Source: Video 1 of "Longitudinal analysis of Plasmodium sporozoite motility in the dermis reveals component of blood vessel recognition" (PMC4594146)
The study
The authors use intravital microscopy to film Plasmodium berghei sporozoites, the malaria stage that mosquitoes deposit in skin, in the ear of anaesthetised mice. They study how the parasites move in the dermis and how they interact with blood vessels.

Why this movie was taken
It is a representative time course of wild-type control sporozoites after needle injection into the dermis of the ear pinna. Sporozoites express mCherry (red) from the uis4 promoter. There is one panel and one channel; no vessel label is mentioned for this movie. The text describes 4-min recordings started 5, 10, 20, 30, 60 and 120 min after injection, so expect the clock to jump between clips. The printed clock (h:min:s) runs from 00:05:00 to 02:03:55. Stacks of 3-5 slices spanning 30-50 µm were taken at about 1 Hz and projected into one plane. The scale bar length is not stated. The paper does not identify the long, fainter red structures.

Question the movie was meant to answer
How do sporozoites move at the injection site, and does their number, speed or path differ between time points?

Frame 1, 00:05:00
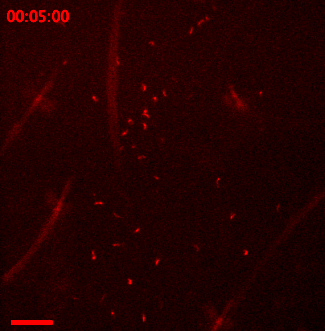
Sporozoites, the slender motile cells a mosquito leaves in skin, have been needle-injected into the dermis of a mouse ear and must leave it to infect the liver. Other work shows that they glide at about 1-2 µm/s without changing shape much: adhesins of the TRAP family, secreted at the apical end, grip the surroundings while an actin-myosin motor under the plasma membrane pulls them rearward. Gliding lets a sporozoite cross collagen and cells until it meets a blood capillary, or sometimes a lymphatic. The recordings ask whether number, speed and path change over two hours; vessels are unlabelled here, so entry can only be inferred.

At 5 min, roughly three dozen sporozoites, filled with mCherry driven by uis4, a promoter active in mature salivary gland sporozoites, are already scattered as single cells. Several show the curved body that in vitro predisposes them to circle. They point in many directions, so no shared heading is evident. A looser group lies beside one long structure, perhaps reflecting where the inoculum settled. Fainter cells are probably deeper or shallower. The long structures are probably autofluorescent hairs, some with follicle or gland tissue alongside. One frame cannot show which parasites are moving.

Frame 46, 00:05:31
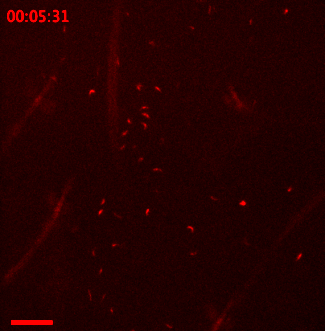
Many sporozoites are gliding, but unequally: some cross open dermis while others keep their place. In 31 s, one curved parasite from the lower centre advances about five body lengths along a nearly straight path, and one toward the far side covers a longer, bent route; others loop or turn within a small area. With sporozoites about 10-12 µm long, the fast ones travel at roughly 2 µm/s. The long structures hold still, so this is active motility, not tissue drift.

The group beside the hair-like structure disperses little: several cells hardly move, while neighbours pivot or circle locally. Scattered cells elsewhere, such as one faint curved parasite, also stay put. Possible reasons are confinement by collagen, poor adhesion turnover or injury during injection.

The parasites take different headings, arguing against one shared cue over this interval and fitting undirected searching. Some dim or brighten, probably changing depth, so a disappearance cannot yet count as vessel entry.

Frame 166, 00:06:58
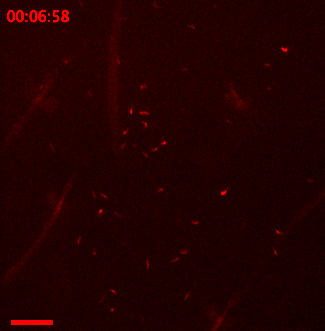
The sporozoites keep gliding, and two kinds of behaviour now separate more clearly: some cells travel through the dermis while others hold one spot. A bright parasite, newly in view near the far upper edge of the field, crosses several body lengths of open tissue in under a minute, at about 1-2 µm/s. Meanwhile a few near-immobile cells, including the faint curved one, keep their place and orientation, so their standstill has lasted about two minutes.

Beside the hair-like structure, two parasites work past stationary neighbours toward the lower side of the group, whereas one at its top bends and turns in place, probably circling tightly. Because neighbours in the same small region differ, local matrix contacts or each cell's own motor and adhesion state probably matter more than a barrier around the whole group.

Roughly as many parasites remain visible as before, with some entering and others leaving view. Vessel entry therefore remains unproven.

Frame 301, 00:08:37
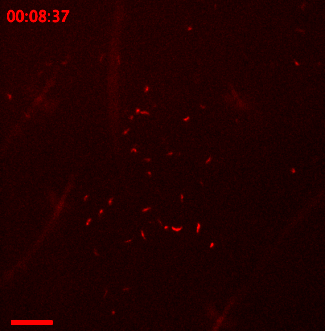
Sporozoites can switch between pausing and gliding, so at least some of the standstill noted earlier is reversible. The faint curved parasite keeps its place until about 07:48, then creeps away. In the group beside the hair-like structure, one bent cell holds position for over a minute, straightens and turns near 08:23, and is gone from that spot by 08:37. The opposite switch also occurs: a parasite on the far side sweeps through an arc by about 08:05, then gains little ground. The motor is probably intact in such cells, with adhesion turnover or a matrix obstacle deciding whether its force produces travel.

Other parasites, including a short, bright one below the group, have stayed put throughout and may be trapped, damaged or simply pausing longer.

Several gliders now occupy the tissue below the group, but they arrive from different sides and keep differing headings, so paths probably just overlap there. Total numbers look similar, and no vessel entry can be identified.

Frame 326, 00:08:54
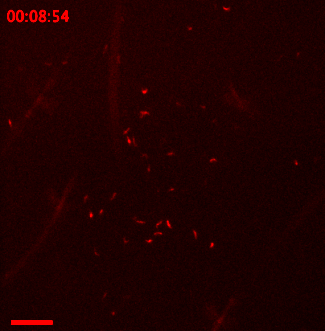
Several sporozoites spend their gliding effort on loops, so an active motor does not guarantee progress through the dermis. Below the group, one bright parasite turns back on itself and by 08:54 is within about a body length of where it began. Another, to the side of the group away from the hair-like structure, keeps changing orientation almost on one spot. The curved, polarised cell body probably favours such turns when the local matrix does not redirect it. By contrast, a parasite near the field's edge advances steadily for about three body lengths, roughly 2 µm/s, so similar motors can yield search or travel.

One cell glides from the top of the group past a stationary neighbour, which barely shifts. The space there is therefore passable, though they may lie at different depths. The short bright parasite below still does not move.

Two cells at the sides of the field fade as they shift, fitting a depth change; neither demonstrates vessel entry.

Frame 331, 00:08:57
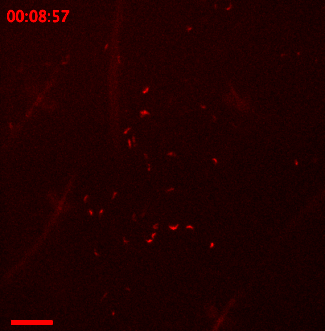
Gliding sporozoites reorient within seconds, faster than they cover much ground. In the three seconds since 08:54, active parasites below the group turn as they move: one swings from steep to nearly crosswise while shifting about one body length. Its bright neighbour now shows a sharp V, probably a flexible cell bending around an obstacle or into a new heading, though slices collected moments apart could exaggerate the kink. The parasite near the far upper edge and a curved one right of the group also pivot with little net displacement. Other work shows that sporozoites follow curved paths, which the dermal matrix can redirect.

The short bright parasite below, and another at the far side, again stay put, so active and inactive cells coexist after almost four minutes of filming. One cell left of the turning pair nearly fades out, leaving only faint traces near its former position; gliding in depth explains this as well as vessel entry.

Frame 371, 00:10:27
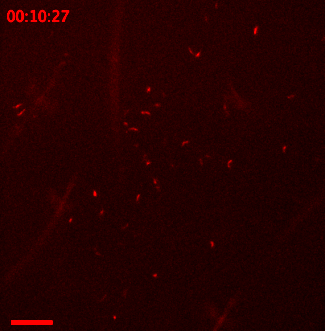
By ten minutes the sporozoites are still searching the dermis, with a similar number in view and no obvious outward front. The clock jumps from 08:57 to a second recording, so most individuals cannot be matched; the busy cells below the group have dispersed, fitting gliding, though some may have changed depth.

From 10:04 to 10:27 one bright parasite in the upper field advances three to four body lengths, at roughly 1.5-2 µm/s. Another, on the far side from the hair, flexes into a tight crescent and turns within about a body length or two. In the group, a parasite arcs over a stationary neighbour, then leaves past its end, again showing that inactivity there is a property of the cell or its immediate contacts.

The short bright parasite below has barely shifted in over five minutes, which makes injury or firm trapping more likely than a pause. Two others lie parallel by the far hair-like structure, holding place; nothing shows whether a vessel lies there.

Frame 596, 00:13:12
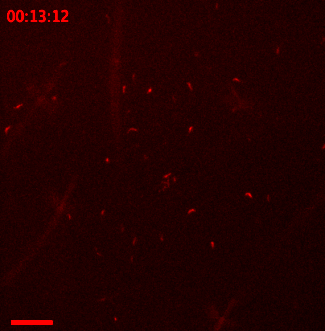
Sporozoites keep changing between gliding, turning on the spot and halting, so most of the motion remains local searching. One parasite by the far hair-like structure glides off toward the field's edge by 11:22 while its parallel partner stays, so holding place described only one of that pair. In the group, the stationary neighbour, which has lain crosswise in the same spot since about 06:40, slides off at about 11:00 and has turned and glided away by 11:10. A halt of more than four minutes can therefore end in normal gliding. A bent cell below it keeps its spot throughout, while that cell's small neighbour leaves after 11:48. Conversely, a cell between the group and the lower hair-like structure creeps to a new site by 11:48 and stays there.

A crescent-shaped parasite right of the group repeatedly reorients yet gains barely two body lengths in 165 s, probably turning against local matrix. Below the group, several faint cells crowd together from 12:17, though movement between slices may break one cell into pieces. Their meeting could reflect a permissive pocket or chance overlap.

The bright upper parasite slows and dims by 12:46 without much sideways travel, suggesting a change of depth; vessel entry is not shown.

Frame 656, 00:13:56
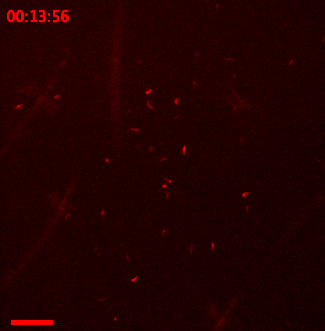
The sporozoites vary their progress from moment to moment, so speed reflects current contacts as well as the motor. The upright parasite in mid-field advances over a body length by 13:27, at about 1 µm/s, then creeps at perhaps a third of that, probably through weaker adhesion turnover or denser matrix. Toward the far side, two cells circle in one small area; a bright crescent ends almost where it began, so gliding yields no net travel. Below, one cell covers about four body lengths toward the field's lower edge.

The crowded faint cells now resolve into separate bodies while one moves off, so at least some of that cluster was several cells. In the upper group, the long-anchored bent cell straightens without leaving, showing flexibility without travel.

By the far hair-like structure, a parasite glides past the stationary partner and fades by 13:56. The partner's immobility is therefore local or intrinsic; fading may be depth change and does not show vessel entry.

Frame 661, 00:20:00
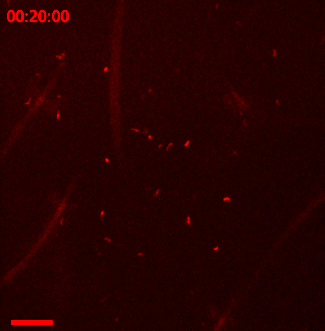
By 20 min the sporozoites divide more sharply into movers and cells that stay put. Across the six-minute gap between recordings, the short bright parasite below the group and an elongated one in the group keep almost exactly their places and orientations. These are probably the same cells, stationary for at least most of that time; firm trapping or damage now seems likelier than a brief pause, although unseen excursions remain possible. Two others have not been wholly fixed. A cell in the lower field, upright and unchanging from 10 to 14 min, keeps its site but now lies nearly crosswise, and the one beside the lower hair-like structure lies about a body length from its earlier spot. Both fit gliding that resumed without carrying the cell far.

The mobile population has rearranged. The crowded faint cells below the group are no longer together, so their gathering was transient, fitting chance overlap better than lasting attraction. The bright cells at the top of the group are also gone from their spots. Several parasites form a loose row from the group into mid-field, perhaps sharing a permissive path or merely crossing.

Fewer parasites are visible. Some may have left through vessels, but the hair-like structures now look sharper, so a changed focal depth could explain the difference.

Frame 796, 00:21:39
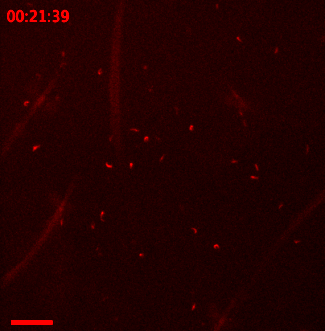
Sporozoites alternate between travel and tight local turning, so gliding and searching still dominate at about 20 min. The bright crescent of the lower mid-field glides about six body lengths toward the far side by 21:07, near 1 µm/s. One parasite between the two left hair-like structures covers about three body lengths in 15 s, roughly 2 µm/s, then mostly turns around its new site. The lower-field cell that lay unchanged throughout the 10-min recording now reorients repeatedly within a body length: its motor is active yet it gains no ground, so its earlier standstill was reversible.

Two compact bright cells flanking the central hair-like structure keep their places, then appear as curved, longer bodies and shift slightly, one by 20:50 and the other by 21:39. They were probably tightly curled or seen end-on.

The loose row breaks up, which weakens the idea of a lasting shared path; elsewhere two cells converge from opposite sides. The short bright parasite and the elongated one in the group still do not move, so trapping, damage or a very long pause remain possible for them. Numbers look similar, and no vessel entry is evident.

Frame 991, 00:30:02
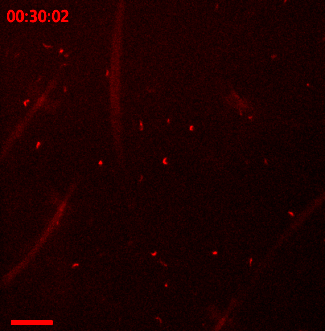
Many sporozoites remain motile at 21-24 min, but much of that motility is spent in loops. One bright crescent beyond the lower end of the central hair-like structure keeps its site for two minutes while its curve faces successive directions, so it is probably circling. A neighbour comes alongside by 22:02 and then leaves, so the site is not a closed trap. Another, between the two left hair-like structures, shuttles back and forth over about three body lengths, then halts in a compact form from about 23:27.

The clearest switch comes from the short bright parasite below the group. What is probably the same cell has kept this spot in every recording since about 05:17; at about 22:50 it bends, and by 23:10 it has glided off. A standstill of some 17 min therefore need not mean a dead motor or a permanent trap, which overturns the case I had built on this cell. Renewed adhesion turnover or matrix giving way could explain the release.

After the gap to 30:02, a compact mid-field parasite keeps its place, but the elongated stationary cell in the group is no longer at its spot, so it too may have moved off. About as many parasites are visible as before, and no vessel entry is observed.

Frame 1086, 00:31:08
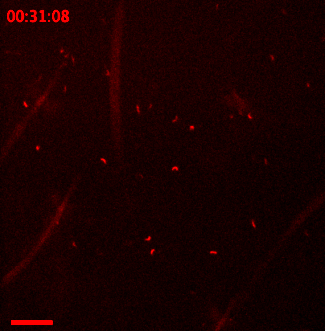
Sporozoites remain motile half an hour after injection, but much of their gliding is still confined to small areas. The bright mid-field crescent shifts barely two body lengths by 30:36, then holds that site while its outline opens slowly from compact to arched; the cell below the central hair-like structure turns almost in place more actively. Their motors are evidently working, probably with the curved body favouring tight turns.

Lower down, a parasite appears to travel about four body lengths in roughly half a minute, meets a turning neighbour at 30:36 and emerges beyond it by 30:45. It then turns near its new site, so the encounter does not hold the two together. In the upper-left group beside the hair-like structure, another glides along an arc past stationary neighbours and stops beside them by about 30:50.

A parasite near the lower-left hair-like structure almost vanishes at 30:13, but a bright one, probably the same cell, is nearby at 30:25. Such reappearance fits movement in depth and cautions against counting disappearances as vessel entry. The compact mid-field parasite still holds its place.

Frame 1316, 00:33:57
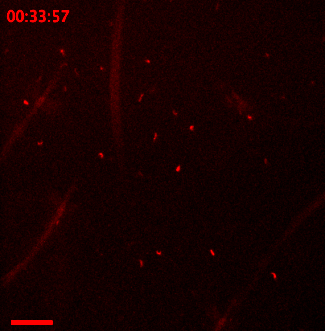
The sporozoites still in view now spend about as much time lying still as gliding in small loops: among the brighter cells, each accounts for somewhat over two-fifths of observations over half a minute, and only about a tenth show travel beyond a body length. Circling is also a state a cell can leave. The bright mid-field crescent slowly changes outline until about 32:30 and then keeps the same compact form and place until 33:57. Its motor may have paused or its grip stalled, although a curled or end-on body could hide small turns. In contrast, the parasite below the central hair-like structure and another in the lower field keep reorienting within about a body length or two, so their gliding remains active.

One lower-right parasite does travel, six to seven body lengths in net distance, but first spends about a minute looping within two to three. It moves at roughly 1-2 µm/s when it leaves that loop at about 32:08-32:45, then nearly stops after 33:28. Sharp redirection fits deflection by matrix.

The lower-left parasite brightens by 31:37 but fades by 32:32, while a faint mid-field cell becomes bright by 33:01. Both fit traffic through depth, and no vessel entry is demonstrated.

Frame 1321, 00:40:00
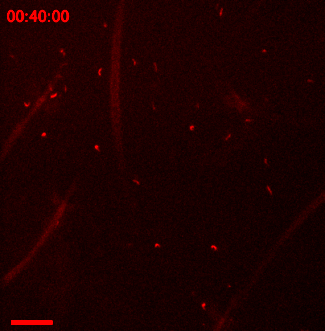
Forty minutes after injection, about as many sporozoites are in view as at the end of the previous recording (somewhat under thirty each time). This argues against a large exit from the skin across the six-minute gap, although arrivals from other depths could replace losses.

At least five cells keep almost exactly their places: the compact mid-field parasite, a small faint cell toward the far side and several beside the upper-left hair-like structure. They are probably trapped, damaged or in long pauses. Others lie only about a body length from earlier cells but face new directions, notably beside the lower end of the central hair-like structure and in the lower field. If these are the same individuals, their motors have probably spent much of the gap on circular gliding.

The other bright compact mid-field cell is gone from its site although it had been motionless for over a minute, so that halt may have ended; parasites occupy new positions on several headings. Gliding or depth change could explain both. One frame cannot show which of these cells still roam, and no vessel entry is visible.

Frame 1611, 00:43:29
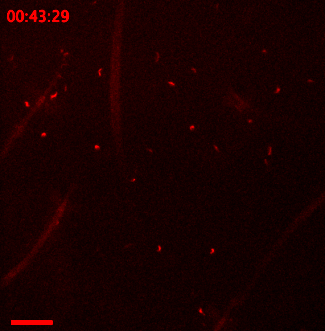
Most sporozoites in view have now come to a standstill, a clear change from the local turning of the 30-min recording: among the brighter cells, about seven in ten observations show no change over half a minute, against about four in ten then, and only about one in fourteen shows travel beyond a body length. Failing adhesion turnover, firm trapping and long pauses would all fit. Several cells in the upper-left group hold both place and heading. Two of the three lower-field parasites turn early, then lie still from about 41:25-41:35, while the third and the compact cell left of the central hair-like structure keep changing orientation on their sites.

A few still travel. The bright parasite near the upper edge slows after 40:35, then follows broad bends at up to about 2 µm/s, hardly moves from 42:15 to 42:32 and glides on again until about 43:10, ending by turning within a small area. Its slowing is thus a pause, not exhaustion. A fainter mid-field cell to the right of the central structure creeps downward, stops after about 41:45 and lies crosswise by 42:19.

Toward the far side, one traveller fades by 41:45, and a parasite appears nearby by 43:29, perhaps the same cell returning through depth. Numbers look similar, and no vessel entry is shown.

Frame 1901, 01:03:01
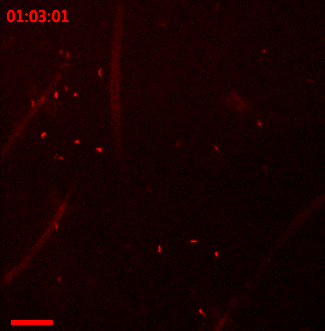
At one hour the arrest already seen at 40 min persists without clearly deepening: about seven in ten observations of the brighter cells again show no change over half a minute, and about a tenth show travel beyond a body length. Across the gap to 01:00:05, several keep almost the same place and orientation, including the crescent left of the central hair-like structure, and most of the upper-left group then holds still for three minutes. The three lower-field cells, one of which still turned at 43 min, now barely change, perhaps from failing adhesion turnover, depleted adhesins or energy, or firm trapping.

Motility is not lost. A parasite emerging in the lower field by 01:01:17 creeps at first, then from about 01:01:50 works some three body lengths across the tissue by 01:03:01, near 0.5 µm/s in net terms with bursts near 1 µm/s. One at lower left loops from the start and speeds up to 1-2 µm/s after about 01:01:53. Beside the lower end of the central structure, a bright cell still turns on the spot while neighbours move in tight paths. Another just beyond it slows, stops and fades.

About as many parasites are visible as at 43 min, but mid-field has largely emptied of bright cells. Dispersal, depth change or unseen vessel exit could explain that; no entry is visible.

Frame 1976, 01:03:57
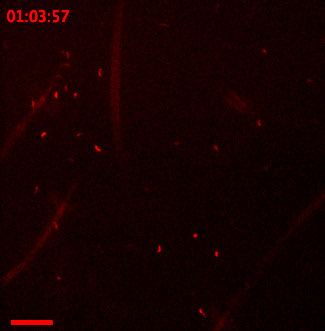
Most sporozoites stay arrested at the end of this one-hour recording, and the few still active mainly spend their gliding on loops. In the lower field, the parasite between two stationary neighbours turns steeply and shifts over a body length within 9 s, then bends round and ends within about a body length of its start. Its motor and adhesion turnover clearly work, so depletion of energy or adhesins is not universal after an hour, although it could still explain the arrested neighbours. The bright crescent beside the central hair-like structure also keeps reorienting on its site, while its dimmer neighbour shifts about a body length only in the last seconds.

Real travel persists: a faint parasite, probably one of a close pair, glides four to five body lengths between the two left hair-like structures, averaging about 1 µm/s with a pause and a late burst near 2 µm/s. Its apparent partner fades nearby, probably through depth. The upper-left group and the crescent above hold still. Numbers look similar, and no vessel entry is visible.

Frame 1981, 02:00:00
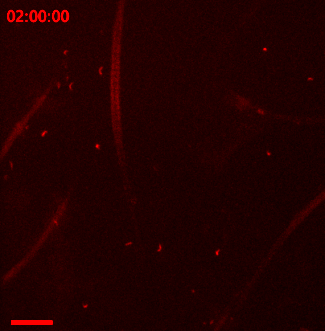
By two hours, the sporozoites still in view are largely those that had already stopped travelling. Across the 56-min gap, seven or eight lie almost exactly where they were, most with a similar outline: the crescent beside the central hair-like structure, the two lower-field stationary cells and two toward the far upper side. These are probably the same individuals, trapped or unable to renew adhesion. Their retained mCherry and slender bodies argue against lysis, but do not prove viability.

The active looper between the two lower-field neighbours is gone, fitting selective departure of motile cells. Arrest may also end unseen: a cell near the lower right hair-like structure, fixed throughout the one-hour recording, is no longer there. In the upper-left group, two bright still cells are replaced by two crescents about a body length away. With the faint cell between them they form much the same triangle, so a shift of tissue or focus beside that hair could explain this as well as renewed gliding. The circler left of the central structure keeps its site but looks compact, perhaps curled or end-on.

About a quarter fewer parasites are visible, through dispersal, vessel exit or death. The central structure now shows the ladder-like medulla of a hair shaft, so the focus has changed too and the loss is uncertain.

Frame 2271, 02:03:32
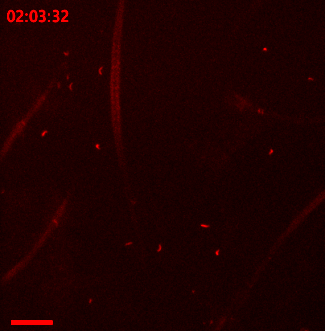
The sporozoites that remain are mostly still arrested at two hours, but at least one gliding motor still works well. A bright parasite appears above the right-hand lower-field stationary cell by 02:01:10, probably rising from another depth, then turns back and flexes through a sharp crescent. By 02:03:32 it is straight, still within about a body length of where it appeared. It loops where the earlier looper had vanished, which weakens my reading that motile cells had selectively departed: it could be the same cell returning.

The compact parasite left of the central hair-like structure alternately lengthens, reorients and rounds up on its site, so it was curled or end-on rather than inert. A lower-left cell creeps about a body length early on, then almost stops. Two faint cells at the left edge disappear within 35 s, through gliding sideways or in depth.

The two upper far-side cells, the crescent and the lower-field pair stay fixed, probably trapped or damaged. No vessel entry is visible.

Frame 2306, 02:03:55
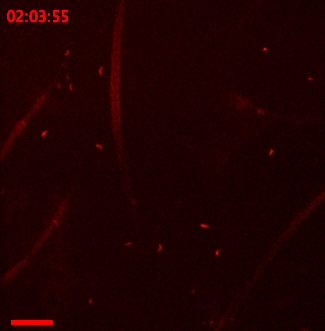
At the end of the two-hour recording, the remaining sporozoites show gliding activity only as turning on the spot. The parasite left of the central hair-like structure lengthens from its compact form within seconds, briefly rounds up, then lies as a curved, nearly crosswise body by 02:03:52, all within about a body length. This supports a working motor in a cell curled or seen end-on, spending its force on tight circles. The crescent at the top of the upper-left group also pivots by 02:03:44, then holds. The bright lower-field looper stays straight and almost still, so its activity is intermittent.

The other cells keep place and outline, probably through trapping, damage or long pauses. Only about twenty parasites are visible, against roughly three dozen at 5 min. Together, the clips fit a shift from widespread searching to local turning and arrest, but dispersal, depth change, death and unseen vessel exit cannot be separated here.

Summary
Sporozoites glide when an actin-myosin motor pulls secreted adhesins rearward, as other work shows; here that motility first serves a dispersed search of the dermis. At 00:05:00 about three dozen cells are visible, a loose group beside the central hair. Until about 00:14 many travel on differing headings, the fastest near 2 µm/s if a body is 10-12 µm long, while neighbours loop, pause or hold still. By 00:21:39 the group has loosened. At 30 min travel has become uncommon, and cells are about equally often circling locally or lying still. The larger change comes between 34 and 40 min: from then on about seven in ten observations of the brighter cells show no movement, and this is much the same at one hour. At two hours fewer than twenty or so remain, nearly all stationary or turning within a body length. Arrest can be reversible even when long: what is probably one cell kept its spot from 00:05:17 to about 00:22:50, then glided off. Trapping, weak adhesion turnover, damage and long pauses probably all contribute. Vessels are unlabelled and no entry was identified.

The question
The movie answers this for one injection site. Paths are straight, bent or looping, with pauses and no shared heading. Among the brighter cells, the share of observations with travel over 10 µm in half a minute falls from about 39% at 5 min to 31, 27, 11, 7, 11 and 2% at 10, 20, 30, 40, 60 and 120 min. Local turning or creeping is most common at 20-30 min (42-47%), and stillness rises from 27% at 5 min to 71% at 40-60 min and 82% at 120 min. Visible number by one threshold is about 35 at 5-10 min, 29 at 20-30 min, 25-27 at 40-60 min and 17 at two hours, so most loss of motility precedes the last fall in number. Cells that do move slow less: their median falls from about 1.1 µm/s at 5 min to 0.7-0.8 at 40-60 min. Other recordings of P. berghei in mouse ear likewise found paths confined after about 20 min, speed stable for 30 min and lower by 60-120 min, and fewer motile cells (PMC8033530). Projected depth, focus changes and recording gaps leave the falling count open: vessel exit, dispersal, depth change or death. In unlabelled recordings, entry has been recognised as a sudden rise in speed; no convincing case was found here, but samples were about 3 s apart and a brief burst could be missed.

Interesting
1. Sporozoites lose net travel before they lose motility: travel drops by 30 min while turning peaks, and stillness follows by 40 min. Other work links slow, confined movement to blood vessels but also finds it away from them (PMC10205706), so circlers here may be probing vessels or may be held by matrix. The sequence is fairly certain in this site; its cause is not. Labelled vessels and collagen with faster three-dimensional tracking would test this.

2. Moving and stationary parasites share small regions, and stationary ones restart after about four minutes (00:11:00) or 17 (00:22:50). Cell-specific adhesion or motor state may matter more than regional barriers. I am moderately sure, since depths may differ and identity across recording gaps is inferred. Calcium reporters, viability dyes and collagen imaging could separate the causes.

3. Several parasites persist beside the upper-left hair from 30-43 min to two hours, which could mark a retention niche at a follicle. Confidence is low: identity is unproven and chance is possible. Follicle markers, randomised-position statistics and imaging over one to two days would test it.

